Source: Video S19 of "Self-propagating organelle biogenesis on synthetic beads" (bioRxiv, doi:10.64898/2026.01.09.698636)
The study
The authors inject 1 µm synthetic beads, coated to capture chosen centrosome assembly proteins, into living early Drosophila embryos. They test what the beads do compared with the embryo's own centrosomes, which share one common cytoplasm and go through rapid, near-synchronous nuclear cycles.

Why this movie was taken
It is part of the structural comparison with endogenous centrioles. Anti-ALFA-Nanobody beads were injected with mRNAs encoding ALFA-Sas-6 and Ana2-ALFA (the ALFA tag is not fluorescent). Green: NG-Asl, a NeonGreen fusion of the centriole protein Asl. Magenta: Jupiter-mCherry, a microtubule marker. Single two-colour panel, SoRa super-resolution spinning disc, kept centred on one bead. White arrowheads follow endogenous centrioles; cyan asterisks follow the objects the authors compare with them. The clock is mins:secs from the first image, taken about 30-45 min after injection, and runs from 00:00 to 35:45 (about 15 s per frame, worked out from the frame count). Scale bar 2 µm.

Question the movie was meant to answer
How is Asl arranged at the bead, the asterisk-marked objects and the endogenous centrioles, and how do these change over time?

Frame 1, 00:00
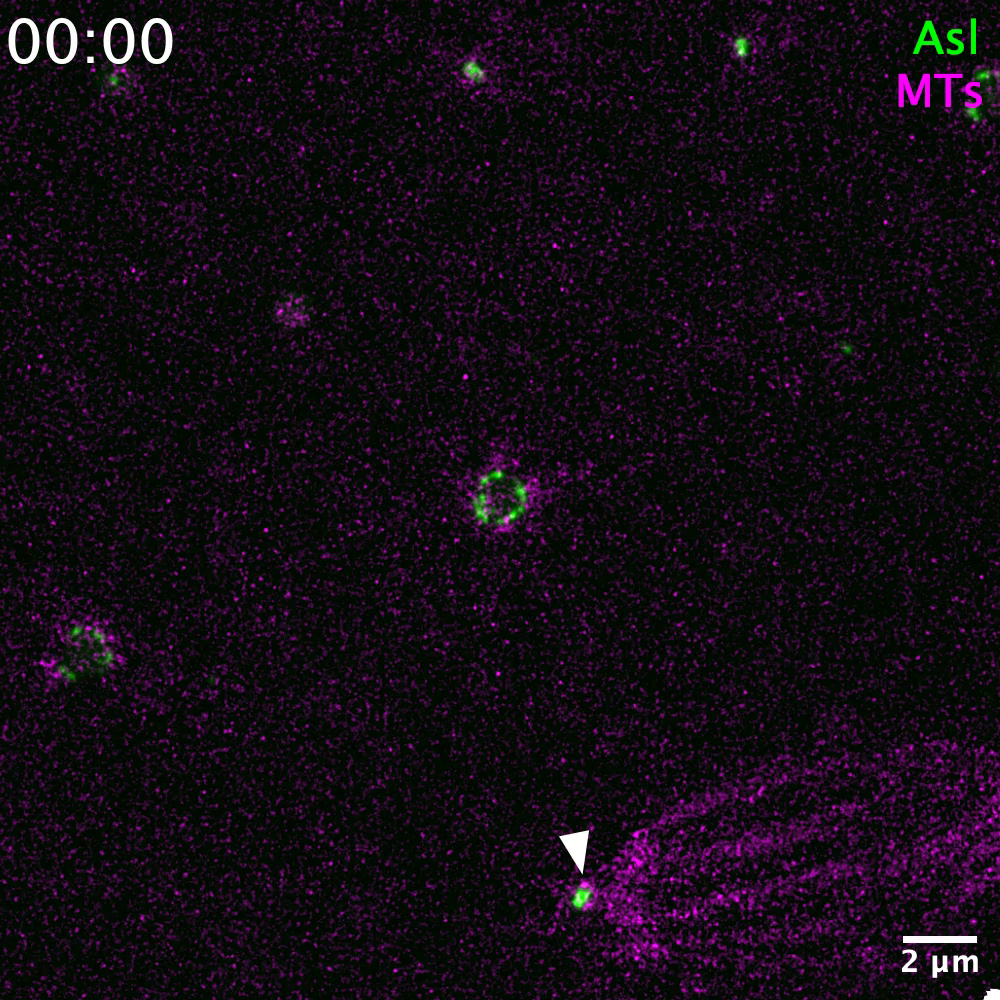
In the early fly embryo, nuclei and centrosomes share one cytoplasm and cycle together. Normally each centriole assembles a daughter once per cycle: Sas-6 and Ana2 build the cartwheel that templates it, while Asl, on the outside of the older centriole, helps recruit Plk4 to start duplication and supports the mitotic pericentriolar material that organises microtubules. Here the beads capture tagged Sas-6 and Ana2, which tests whether concentrating cartwheel proteins on an artificial surface can draw in Asl and produce centriole-like structures.

The cytoplasm is in mitosis: the arrowheaded endogenous centriole sits at the pole of a large spindle, whose Jupiter-labelled microtubule bundles fan away from it. The opposite pole and chromosomes are not visible, so metaphase and anaphase cannot be separated. Asl is compact at this centriole, but on the central bead it forms a broken ring of discrete foci about 1.3 µm across, so the bead surface has already recruited Asl, unevenly. A probable second bead nearby carries a fainter, patchier ring. Both have only a sparse microtubule halo, suggesting much weaker microtubule organisation than at the spindle pole. Other small Asl foci lie free of these rings; without asterisks or spindles beside them, their origin is uncertain.

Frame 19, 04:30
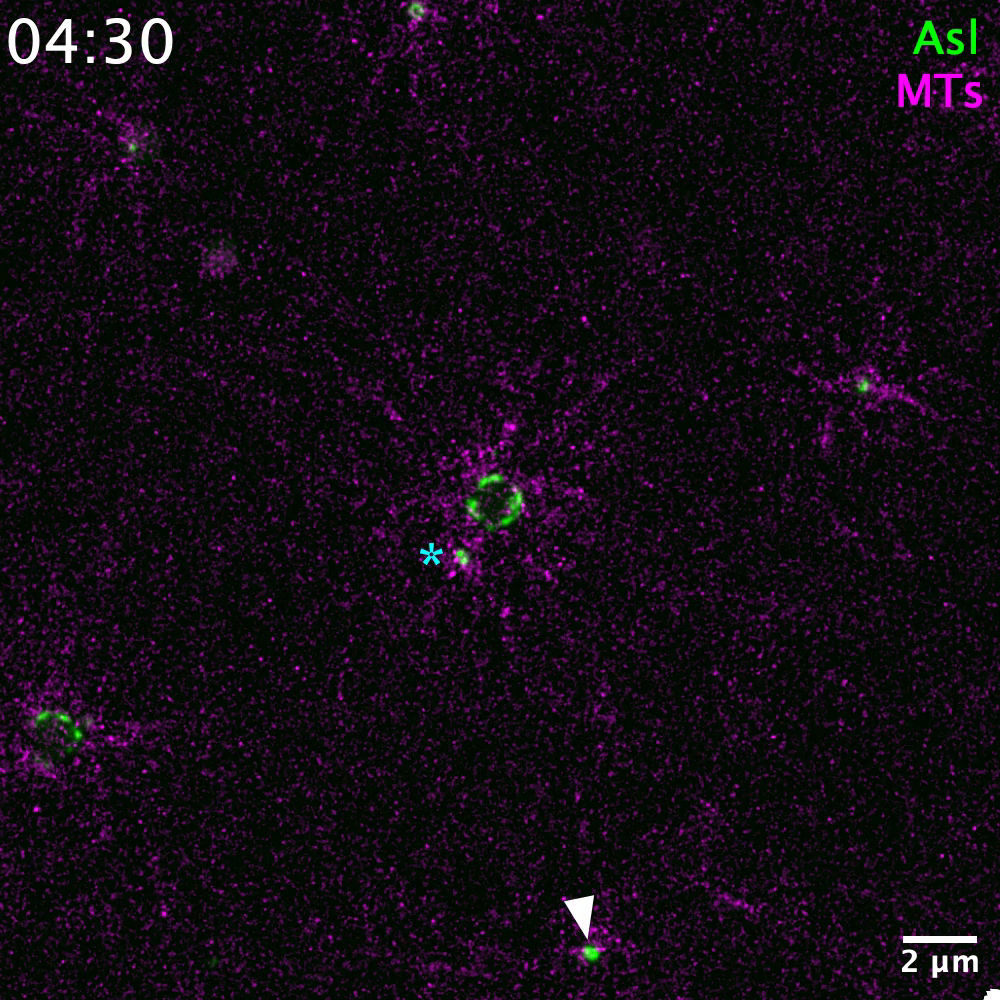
The cytoplasm is leaving mitosis, and the bead releases a centriole-like structure as the endogenous centrioles separate. At the spindle pole, the elongated Asl body resolves into two foci about 0.5 µm apart by 01:00 and 0.65 µm apart by 01:45, consistent with mother and daughter disengaging, while the spindle bundles pull away from the pole. Over the same minute, part of the bead's own Asl ring bulges outward (asterisk, from 01:15). It is clear of the rim by 02:00 and about 1.2 µm from the surface by 04:30. Because the focus can be followed from the rim outward, release explains it better than a free focus drifting into the focal plane. The Asl ring persists, so the bead has not simply shed its coat. Probably Sas-6 and Ana2 on the bead built a discrete assembly that responds to the same mitotic-exit signals.

The spindle leaves view while the bead and several free foci grow longer asters, fitting a cytoplasm-wide shift as Cdk1 activity falls. The released focus also gains Jupiter signal, suggesting it may organise microtubules itself, although the bead's aster overlaps it. The arrowheaded centriole at 04:30 cannot be traced continuously to either separated focus.

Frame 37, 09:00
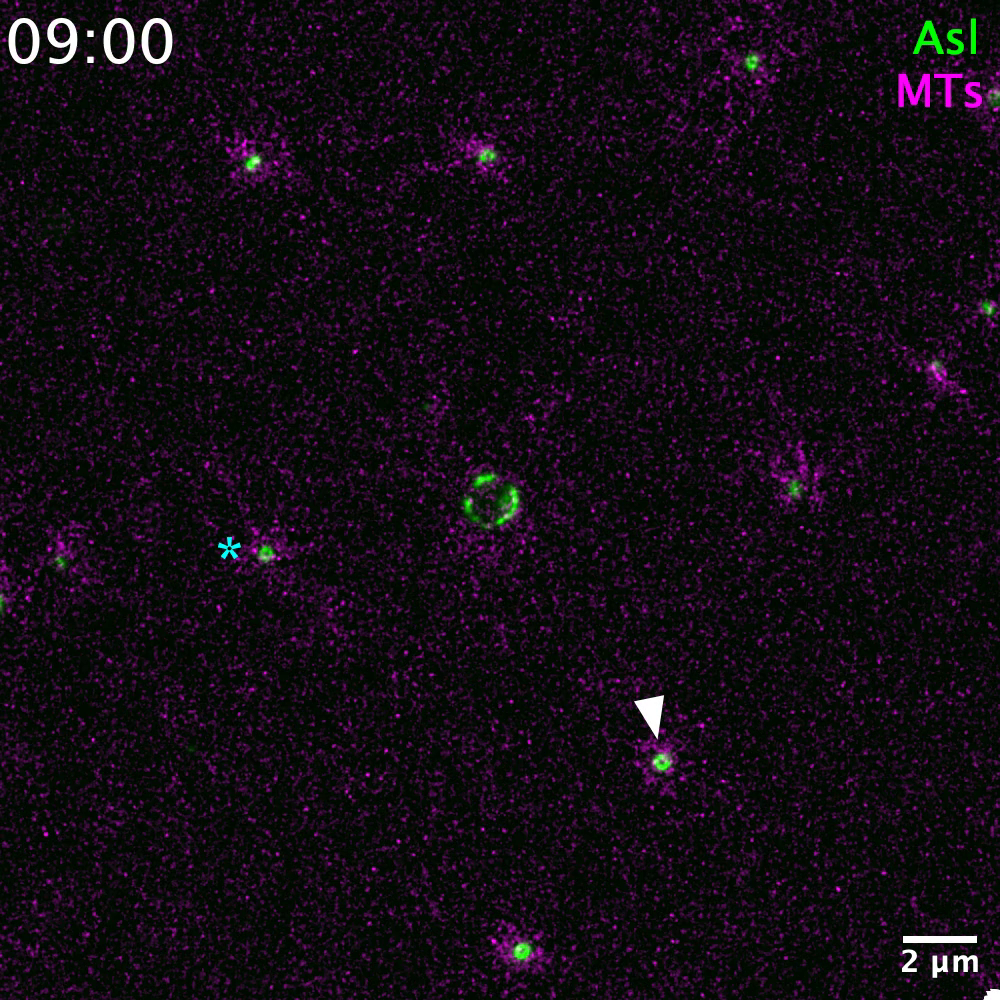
The cytoplasm is now in interphase, and the asterisk-marked assembly separates from its bead much as paired centrosomes do. Its distance from the bead centre grows from under 2 µm to about 6 µm, fastest at the end. The arrowheaded endogenous centriole and its neighbour, possibly its disengaged partner, move from about 3 to 6 µm apart between 05:15 and 09:00. Microtubule-based motors may drive both, though flow could contribute.

The assembly carries its own Jupiter-rich aster, strongest around 06:45-07:30 and away from the bead's, strengthening the case that it organises microtubules itself. Its Asl now resolves as a small, dimmer, hollow ring resembling the endogenous centriole's roughly 0.5 µm ring, suggesting Asl surrounds a centriole-sized core rather than forming an amorphous clump.

The bead keeps its broken Asl ring while its aster shrinks to almost nothing, so retaining Asl does not sustain microtubule organisation. Other asters also weaken by 09:00, suggesting a shared cell-cycle change, though focus may contribute; no spindle is visible yet.

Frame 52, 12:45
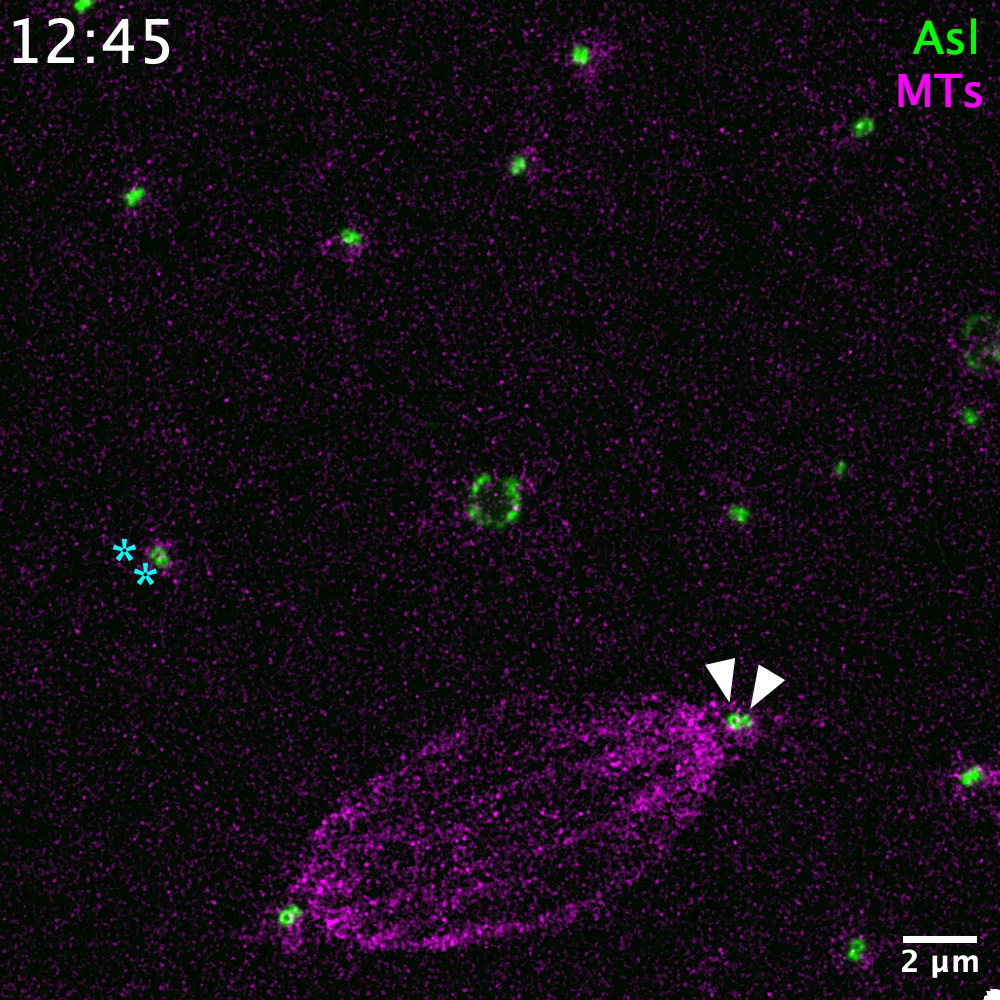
The cytoplasm has re-entered mitosis, and the endogenous centrosomes prepare for it in a way the bead-derived assembly does not. Around 09:45 the arrowheaded centrosome's aster roughly doubles from its 09:00 low, as expected when mitotic pericentriolar material builds up, while the asterisk-marked assembly and the bead show no comparable rise. Jupiter-rich microtubules then link the arrowheaded centriole and its neighbour by 10:15-10:30 and form a bipolar spindle by 11:00, supporting the idea that these two are partners. Pole separation grows from about 7 to 13 µm by 12:45 without a clear pause, quickening in the last half minute, consistent with anaphase, though chromosomes are unseen.

At one pole the endogenous Asl signal becomes paired from about 11:30 and is clearly a ring plus a smaller adjacent focus at 12:45. Probably the daughter is acquiring Asl as it matures and separates from its mother; in normal fly embryos new centrioles take up Asl around disengagement, not while they assemble (PMC4046630).

The asterisk-marked assembly, now about 9 µm from the bead, already shows a lobe on its Asl ring by about 11:00 and carries two asterisks from 12:00. This suggests it has duplicated and is following the same programme, but the two units are barely resolved. It builds no spindle, perhaps because it lacks an associated nucleus. The bead keeps its broken Asl ring but little microtubule signal.

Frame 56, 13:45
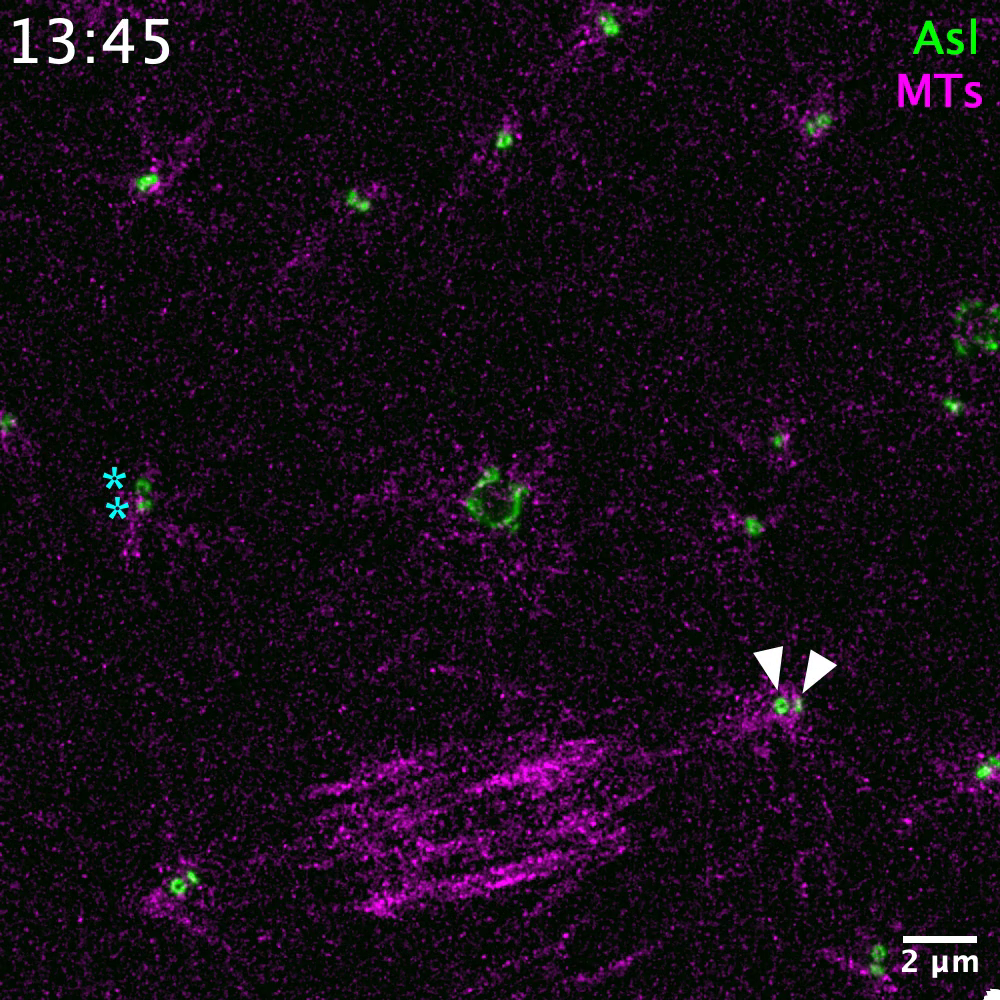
The endogenous spindle completes late anaphase and enters telophase. Its poles separate from about 13 to 17 µm, faster toward the end, confirming the earlier anaphase reading. Between 13:30 and 13:45 the Jupiter-labelled bundles lose most of their connection to the poles, leaving a central array. This fits anaphase B, in which interpolar microtubules slide apart, with daughter nuclei probably reforming in the gaps.

Falling Cdk1 activity probably also licenses centriole disengagement. At both poles the Asl ring and its smaller partner move from nearly touching to about 0.5 µm apart. The asterisk-marked assembly does the same, now resolving into a small ring and a second focus with similar spacing. This strengthens the case that it duplicated and separates on the embryo's clock. Several free foci also appear paired.

Short asters grow around the asterisk pair and other foci. The bead gains only a diffuse halo, but its Asl ring changes shape: swellings rise from it at several points by 13:15-13:45, and a small nub appears at one edge. Probably new assemblies are beginning to bud from the surface at this mitotic exit, as one did at the last.

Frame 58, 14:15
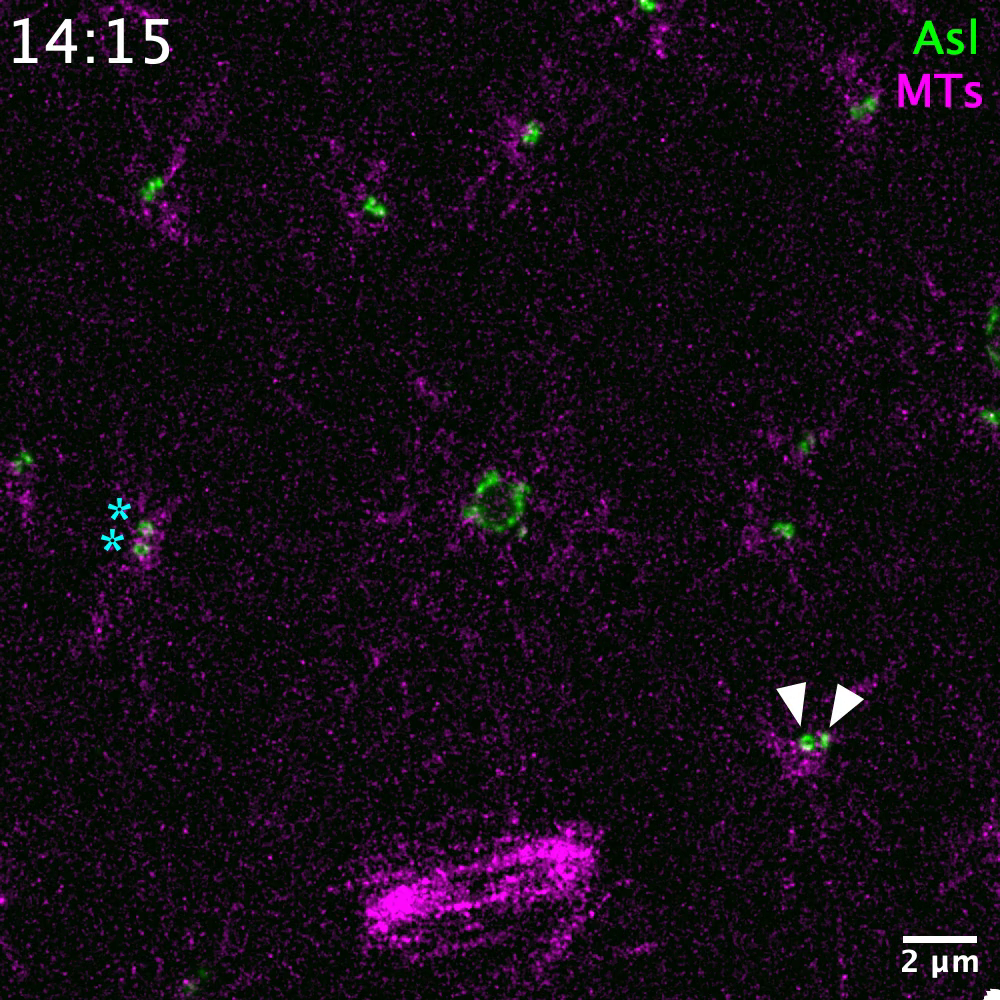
The dividing nucleus has almost finished telophase: spindle elongation slows while the central spindle condenses. The poles move only from about 17 to 18 µm apart, but the Jupiter-labelled array shortens steadily from about 9 to 6.5 µm and tightens into fewer bundles, brightest at their two ends. Probably the bundles lose their outer, pole-facing portions while crosslinkers gather the rest into a midbody-like remnant. The gaps toward the poles widen, leaving room for the unseen daughter nuclei.

The arrowheaded Asl pair stays about 0.5 µm apart, so disengagement has not yet led to wider separation. The asterisk pair is slightly wider, about 0.6 µm, but its two foci now look more alike and gain close Jupiter signal, fitting two small centriole-like units rather than one irregular clump.

The bead retains its Asl ring while budding continues. The nub seen on the ring at 13:45 becomes a small Jupiter-associated Asl focus, roughly a quarter of a micrometre clear of the rim, and other parts of the ring bulge outward. This is probably another assembly being released at mitotic exit, traceable from the bead surface itself.

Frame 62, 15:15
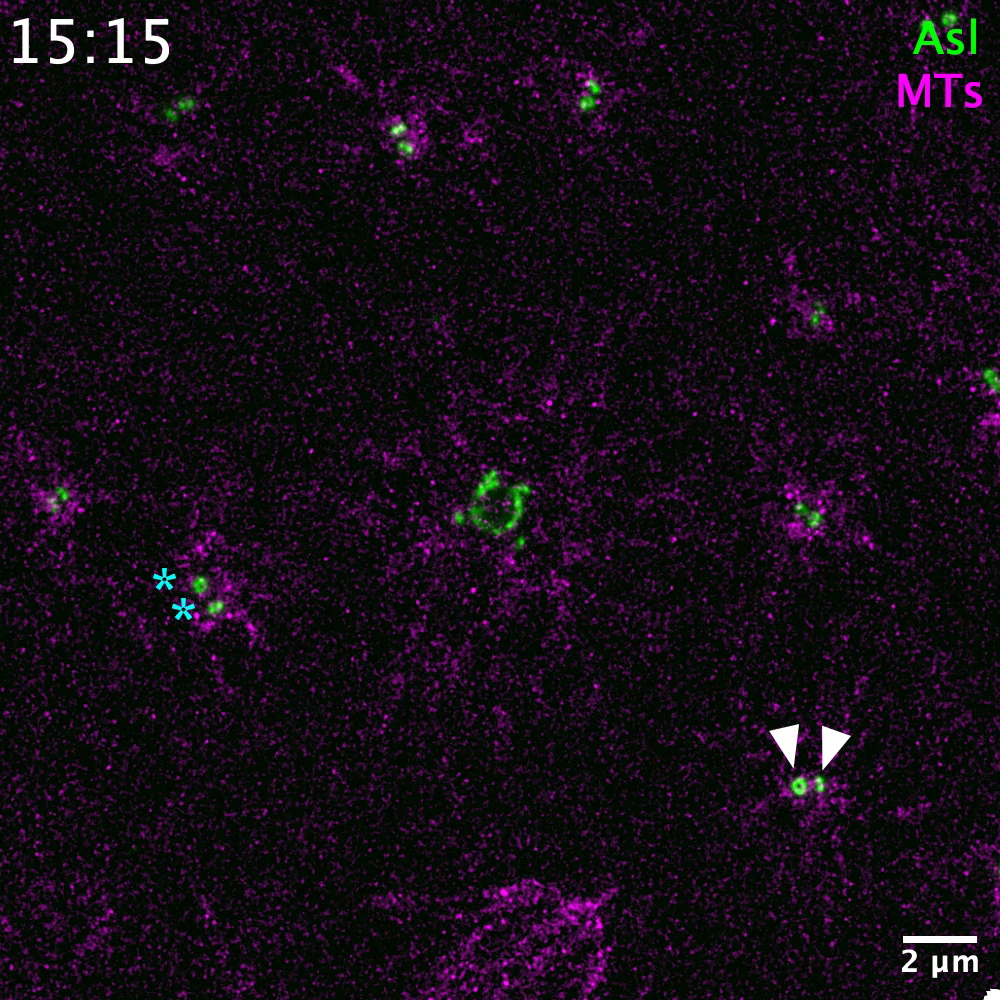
As mitotic exit gives way to early interphase, centriole pairs throughout the shared cytoplasm keep loosening. The endogenous Asl ring and its partner move slightly apart, from just under to just over 0.5 µm. The partner appears as a two-lobed bar, fitting a centriole seen side-on beside one seen end-on, so the pair may retain its roughly orthogonal arrangement despite disengaging. The asterisk pair widens from about 0.6 to 0.75 µm, with one unit ring-like and the other two-lobed, and gathers a shared aster that is now stronger than the arrowheaded pair's. Several free pairs also resolve more clearly.

The bead keeps its Asl ring and regains a loose halo of long microtubules, weaker close to its surface than at the previous exit. Two foci have now detached, lying about 0.4-0.5 µm from different sides of the rim, and the ring still bulges at two further points. Budding at several sites is therefore under way, although no new assembly has yet moved far.

The central spindle does not keep tightening: its visible end dims and its bundles bow apart, probably disassembling, although it is also leaving the field.

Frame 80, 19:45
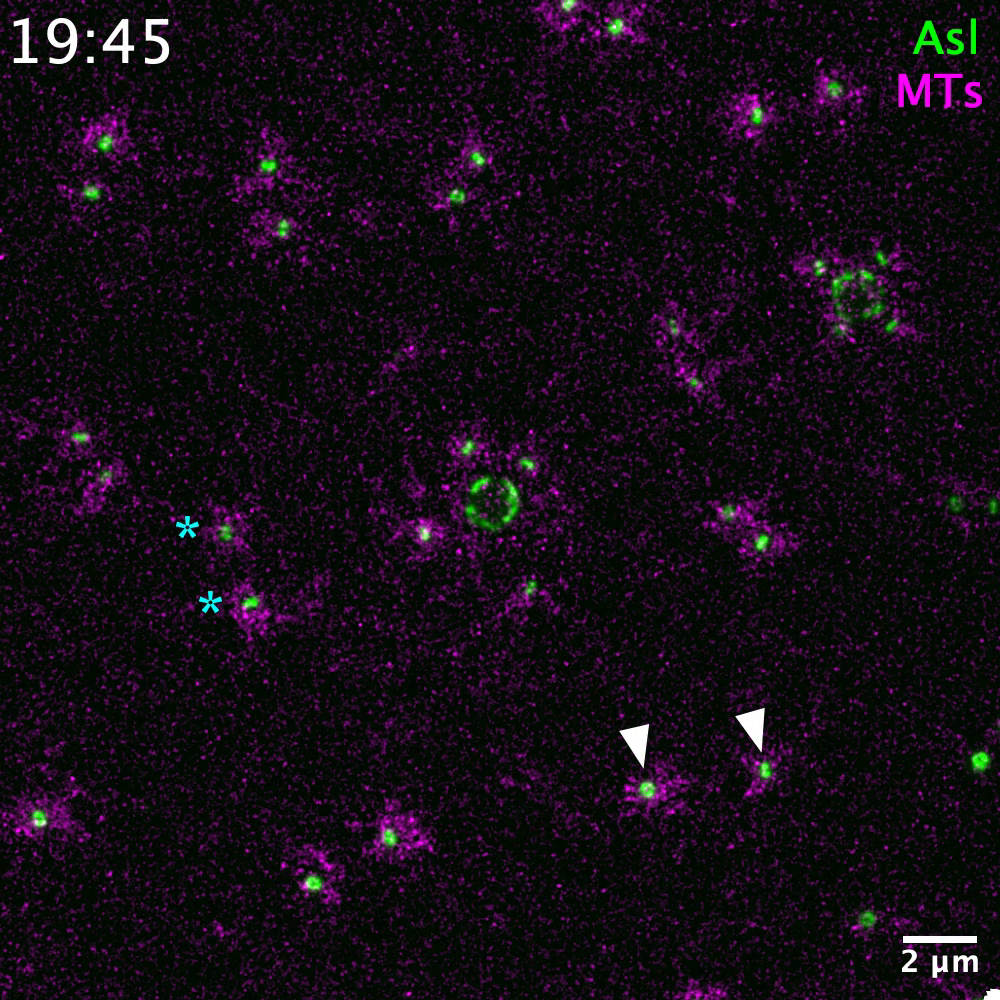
In interphase, the central bead sheds several centriole-like assemblies, one after another. The two bulges left on its Asl ring at 15:15 detach by about 15:30 and 17:00, joining the two foci already free, and all four lie about 0.7-1.9 µm from its surface by 19:45. Each gathers Jupiter signal, while the bead is left with a rounder, smoother Asl ring. Microtubule signal close to the bead does not fall as they leave, so the earlier halo was not simply theirs. A second bead entering the field also has about four surrounding foci, making chance drift of free foci an unlikely explanation. Probably Sas-6 and Ana2 seed several sites per bead, and mitotic exit starts a release that stretches over several minutes.

The endogenous partners part steadily, from about 0.5 to 3.2 µm, each with its own compact aster, as in normal centrosome separation. The asterisk pair does likewise but more slowly, from 0.75 to 2 µm, although its asters are at least as strong for most of this time, perhaps because it lacks a nuclear envelope to move along. Other free pairs also widen, and the central spindle is no longer visible.

